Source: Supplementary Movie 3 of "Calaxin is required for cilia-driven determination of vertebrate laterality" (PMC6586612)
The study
The authors knock out Efcab1, the gene encoding calaxin, a calcium-binding protein associated with outer-arm dynein, in mice and zebrafish, and examine how cilia and sperm flagella form and move without it.

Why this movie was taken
It is one of a pair (Movies 3 and 4) recording cilia of the mouse tracheal epithelium, for comparing control and Efcab1−/− animals. The caption does not give the genotype; by the usual order this one is probably the control (Efcab1+/+ or Efcab1+/−) and Movie 4 the knockout, but this is unsure. Trachea was opened, cut into pieces of about 3 mm, treated briefly with DTT, rinsed, and viewed live in culture medium under differential interference contrast with a 40× or 100× objective. Single panel, greyscale, with no fluorescent marker. There are 489 frames; frame interval and playback speed are not stated for this recording. A white scale bar is at lower right, but its length is not given. No clock is printed.

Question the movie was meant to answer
Do the tracheal cilia in this tissue move, and if so, how?

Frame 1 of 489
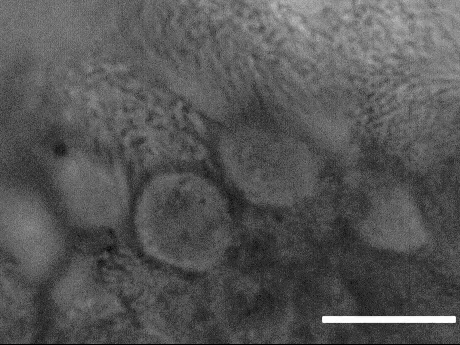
The mouse tracheal epithelium is a mosaic of multiciliated cells, which in other work carry a hundred or more motile cilia each, and secretory cells, which supply airway fluid and mucus components. In each cilium, ATP-driven dyneins slide the outer microtubule doublets of the 9+2 axoneme against one another, and the axoneme's linkages turn sliding into bending. Outer-arm dyneins supply much of the power and largely set beat frequency, while inner arms shape the bend. Coordinated strokes move mucus along the airway. Calaxin associates with the outer arm and binds calcium, so the pair of movies asks whether cilia still beat, and with what stroke, without it; this animal's genotype is not given.

Here the tissue seems to be viewed obliquely from its luminal side. Multiciliated cells carry dense cilia, seen as stippled patches where the shafts probably point toward us and as fine parallel streaks where they lean over, so the cilia have formed and share a local orientation. Between them sit smooth, rounded cells without visible cilia, probably secretory cells bulging into the lumen, although swelling after dissection or DTT could contribute. The cell outlines look intact, but one still frame cannot show whether the cilia are beating.

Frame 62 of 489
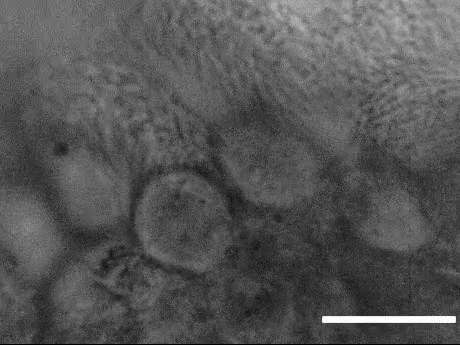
Cilia on probably three multiciliated cells are moving, so their axonemes are probably still turning ATP-driven dynein sliding into bending. On the cell beside the rounded, non-ciliated cells, the cilia go from a stippled array (frame 1 to about 20) to long, aligned streaks and then to a mixed pattern, as expected if the shafts swing from pointing toward us to leaning over. The smaller tuft across the smooth cells beats faster: its cilia reach into the cleft between them at about frames 28 and 55 and draw back each time. A third ciliated patch, beyond the small smooth cell on the far side, is quicker still and sweeps along that cell's edge at about 10, 29 and 50. The neighbouring cell bodies hold their positions, which argues against tissue drift or a focus change. Stipple and streak can therefore be phases of movement in one cell.

Motility is uneven: the dense arrays farther across the epithelium keep the same fine pattern. Their cilia may be still through dissection damage, restraint by neighbours or mucus, or a dynein defect. Beat frequency in hertz remains unresolved, and motion alone does not reveal genotype, since inner arms could power some bending.

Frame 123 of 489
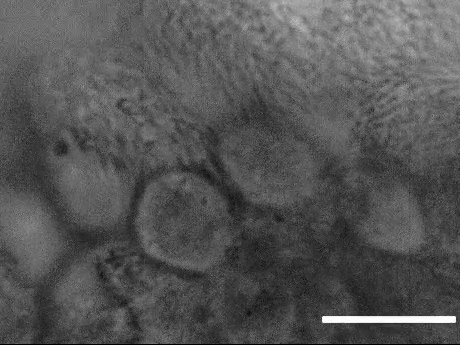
The cilia on both nearer cells keep beating, so the earlier motion was sustained and not a brief twitch. In the smaller tuft, the shafts are gathered into a compact bundle at frames 62, 93 and 123, but they reach into the cleft beside the smooth cells at about 82 and 111. Nothing else enters the cleft between those reaches, so each is one cyclic stroke of about 29 frames, probably with dynein activity switching between opposite sides of the axoneme. The cilia enter the cleft gradually, from about 98 to 111, and clear it within about 4 frames. That asymmetry would suit a slower recovery stroke and a quicker effective stroke.

On the larger cell, the cilia go from coarse dots at about 72 to 92, probably shafts or tips seen nearly end-on, to slanted streaks over the edges of the smooth cells, then a mixed pattern. Neighbouring cilia share these changes, suggesting local coordination, probably through fluid coupling and aligned basal bodies. This cell completes roughly one swing while the tuft completes two, so the two are not phase-locked.

The third patch keeps its faster beat. The distant arrays still do not change, making local stillness or restraint more likely than a brief pause.

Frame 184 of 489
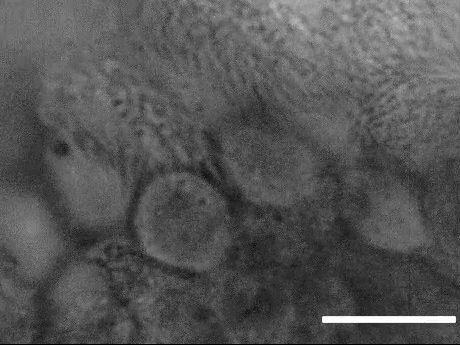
The smaller tuft is beating with a steady rhythm. Its cilia push farthest into the cleft beside the smooth cells at about frames 139 and 168, and they form a similar compact, curved bundle at 143 and 174. One beat therefore takes about 29 frames, the same as before. Such regular return fits dynein activity still switching on and off across the axoneme, with enough ATP to sustain it.

The larger cell follows a slower schedule, which strengthens the view that the two cells are not phase-locked. Its dots drift slowly away from the smooth cells until coarse dots gather at the far edge at 143 and 153, then sweep back toward the smooth cells within about 15 frames, leaving leaning shafts by 174. The slow-then-quick pattern suits a recovery stroke followed by an effective stroke. Its cilia are at different phases across one surface, as in a metachronal wave, though I cannot trace a wave's direction.

The distant arrays keep their overall pattern, so these dense, probably ciliary arrays still show no stroke. Restraint, damage and weak dynein drive all remain possible.

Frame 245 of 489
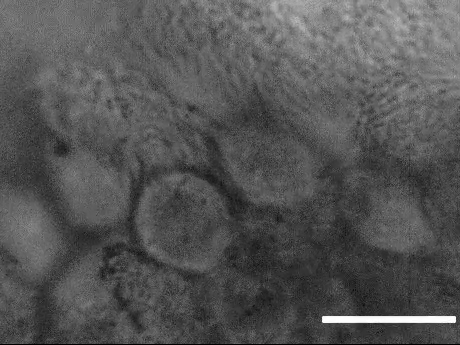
The smaller tuft is holding its rhythm, so its dyneins are probably still switching sides of the axoneme on a regular schedule with ATP in good supply. Its cilia reach into the cleft beside the smooth cells at about frames 196 and 226 and draw back into a curved, compact bundle at 204 and 235. The tuft does not repeat as one unit, however: cilia at the cleft return about every 29 frames, while those along the lower smooth cell's border return about every 33. At 245 the bundle is more tightly curled than at 215, as expected if these groups slip against each other. They could be weakly coupled parts of one cell, or two neighbouring cells.

On the larger cell, coarse dots mark the far edge at 204 and the side toward its smooth neighbour at 225, then give way to slanted shafts at 235. Different parts of the ciliary field are therefore bending at different times, which could be a travelling wave or loosely coupled groups.

The third patch keeps beating every 21 to 22 frames, while the distant arrays keep their pattern, so the activity looks cell-specific. Nothing yet separates normal outer-arm function from partial function.

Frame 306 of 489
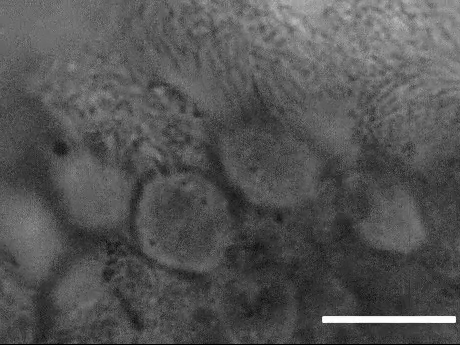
The smaller tuft is still cycling through the same stroke, so its axonemes probably keep switching dynein activity between opposing doublets with little loss of energy supply. Its cilia reach into the cleft at about frames 252 and 284 and curl back at 265 and 296, with an intermediate pose at 275 and 306. One beat follows another without a pause.

The larger cell's cilia slant as streaks at 255, gather as dots toward the far edge at 265 and 286, and show curved shafts beside the round smooth cell at 306. Bending therefore still differs across one apical surface.

The small non-ciliated cell on the far side narrows and broadens at one edge every 20 to 21 frames, most darkly shaded at about 255, 276 and 296. The cell is not contracting: the third ciliated patch beyond it is sweeping its cilia along that edge, with the steadiest rhythm of the three. The distant array near it looks slightly altered at 306, but that follows a periodic image-compression refresh, so it is not evidence that those cilia moved.

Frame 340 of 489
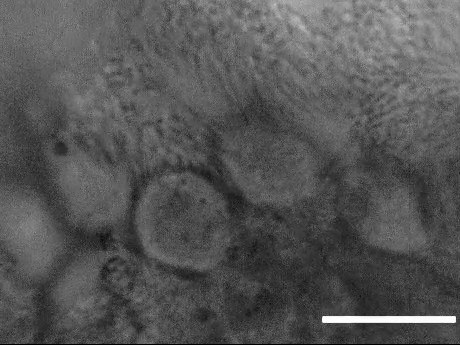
The smaller tuft goes through about one beat, its dyneins probably switching sides once and back. Its cilia reach into the cleft beside the smooth cells at 312 and 317, draw back and curl from 323 to 334, and darken the cleft again by 340. No second reach appears in between, and the shafts can be followed continuously, so one reach is one beat.

The larger cell's cilia move from end-on dots across the apical surface (306 to 317) to slanted shafts between and over the smooth cells (329 to 340). They do not clearly return to their starting pattern, so this cell is slower as well as differently phased.

The small non-ciliated cell on the far side alternately narrows and broadens. A dark band of cilia lies against its far edge at 317 and again at 338, so the third ciliated patch completes one beat in about 21 frames, faster than the tuft. Three rates side by side suggest that each cell, or ciliary group, sets its own pace. The dense distant arrays still show no stroke.

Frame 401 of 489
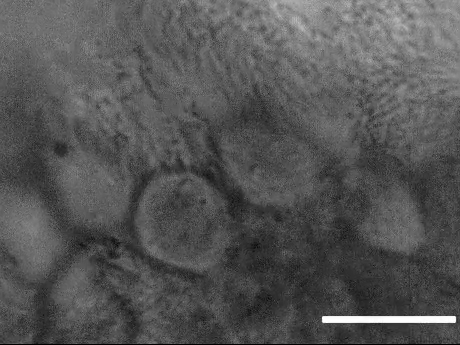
The larger multiciliated cell is still beating, but more slowly than the smaller tuft. Its cilia lie over as slanted, partly curved shafts at frames 350 and 360, turn toward us as coarse dots at 371 to 391 while drifting to the far edge, and sweep back to lean by 401, with long shafts at the far edge. Dots were last prominent at 306 to 317, so a full swing takes some 60 to 70 frames. Differences in mucus load, ATP supply, cilium number or damage could make neighbouring cells beat at different rates, so this does not diagnose a dynein defect.

The tuft occupies the cleft at about 345, 373 and 401, still about 28 frames apart, and curls compactly at 350 and 381. The shafts fan out more at 401 than at 371 and darken the cleft less, so the stroke varies somewhat between repeats.

The third patch goes on sweeping along the small far cell's edge every 21 to 22 frames. The distant arrays still show no stroke.

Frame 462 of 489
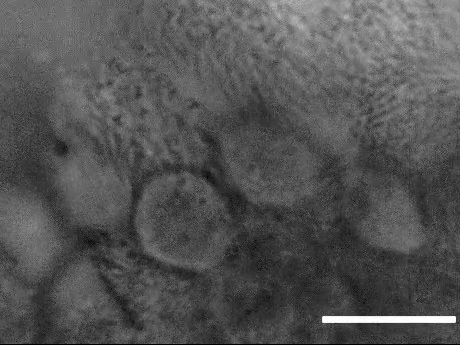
The smaller tuft is still holding its rhythm, so ATP supply and dynein switching probably remain steady to near the end of the recording. Its cilia reach into the cleft at about frames 401, 431 and 462, and curl compactly over the lower smooth cell's border at 411 and 442. That border stands clear as a dark line at 431 and 462, as expected if the shafts swing off it once per stroke.

The larger cell's cilia lean as streaks from 401 to 421, then turn toward us as dots from 442 to 462. With dots earlier at 306 to 317 and 371 to 391, its cycle averages about 66 frames, roughly half the tuft's rate. The rate is not uniform: over the recording so far, cilia at the far edge recur about every 62 frames and those beside the smooth cells about every 72. Their phase difference therefore drifts, which argues against a steady metachronal wave and for loosely coupled groups, or for two adjoining cells.

The third patch, at 21 to 22 frames, remains the fastest. The distant arrays keep their pattern. Sustained beating at unequal rates shows that dynein drive exists, but cannot establish calaxin status without a time scale or a comparison animal.

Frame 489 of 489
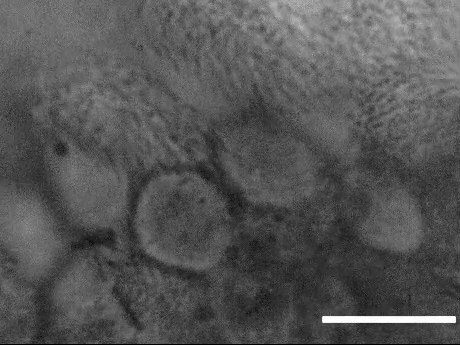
The smaller tuft completes about one more beat, with dyneins probably driving bending first one way and then back. Its cilia leave the cleft between frames 462 and 467, stay curled over the lower smooth cell's border through 475, uncurl by 480 and pack densely into the cleft by 485 to 489. The withdrawal is quicker than the return, as in most of the earlier beats, which would suit an effective stroke out of the cleft and a recovery stroke back into it. I cannot confirm that without seeing fluid flow.

The larger cell's cilia turn from dots at 462 to 467 into slanted shafts beside the round cell from 471, then lift off the neighbouring smooth cell's rim by 489. This quick sweep toward the smooth cells runs roughly the same way as the tuft's withdrawal, so the two cells probably share a planar polarity despite their different rates. The small far cell is shaded at its edge at about 465 and 484 and looks rounder at 489, as the third patch's cilia uncover it.

So cilia on probably three cells beat repeatedly, at different rates, while the distant arrays show no stroke. Dynein drive works here, but calaxin's contribution needs a time scale and a comparison of known genotype.

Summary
Multiciliated cells move fluid and mucus when ATP-driven dyneins slide axonemal doublets and the axoneme's linkages convert sliding into bending. Known work assigns beat frequency mainly to outer arms and waveform to inner arms (PMC11312401). Here probably three multiciliated cells among smooth, probably secretory cells beat from the first frame to the last, each at its own rate. The smaller tuft reached into the cleft beside its neighbours and curled back about every 29 frames, with cilia along the lower smooth cell's border nearer 33. The larger cell's cilia alternated between end-on dots (306–317, 371–391, 442–467) and leaning shafts (329–360, 401–421, 471–489) about every 66 frames. A third patch swept along the edge of the small smooth cell on the far side every 21–22 frames, making that cell seem to narrow and broaden. Smooth cell bodies held position, so drift does not explain the movement. The dense distant arrays kept the same pattern throughout.

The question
Yes, many of the cilia move, by repeated back-and-forth bending. Successive frames follow single beats, so each reach into the cleft is one cycle. In the tuft and the larger cell the stroke is asymmetric: a slow drift one way and a quicker sweep back, roughly the same direction in both. Rates differ between cells by about threefold and also within a ciliary field. The distant arrays show no repeated sway larger than about one hundredth of the tuft's reach. Stroke planes, beat frequency in hertz and fluid transport remain unresolved. In Movie 4 cilia also beat over much of the field, with recurrences of roughly 53–86 frames. Without frame rates and genotypes this cannot be called slower. A later paper from this group describes abnormal motility of tracheal cilia in the mouse mutant (PMC10139691), so movement alone does not tell the animals apart.

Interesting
Neighbouring cells beat at about 22, 29–33 and 66 frames per cycle. Cilium length, load, ATP supply, damage or dynein composition could differ. I am confident of unequal rates, not of the cause. High-speed recordings with a known frame rate, then axoneme staining of the same cells, would test this.

Within the larger field, cilia at the far edge recur near 62 frames and those beside the smooth cells near 72, so their phase drifts. Weak coupling or two adjoining cells could explain it; a steady metachronal wave would not. I am moderately sure. Marking cell borders would separate the two.

The distant arrays look densely ciliated yet still, although short microvilli on some surfaces are not excluded. Mucus restraint, dissection damage or weak dynein drive could explain it. I am confident there is no sizeable stroke, but unsure why. Further mucus washing and a viability dye would help, and reactivating permeabilised cilia with ATP would test axonemal competence.

The quick sweep is probably the effective stroke: the tuft leaves the cleft faster than it enters in most cycles, and the larger cell shows the same slow-then-quick pattern. Asymmetric beating is known for single mouse respiratory cilia (PMC3555913). Confidence is moderate, because the oblique view distorts apparent speed. Side-view imaging with tracer beads, with and without altered calcium, could link stroke direction to flow and test calcium sensitivity.

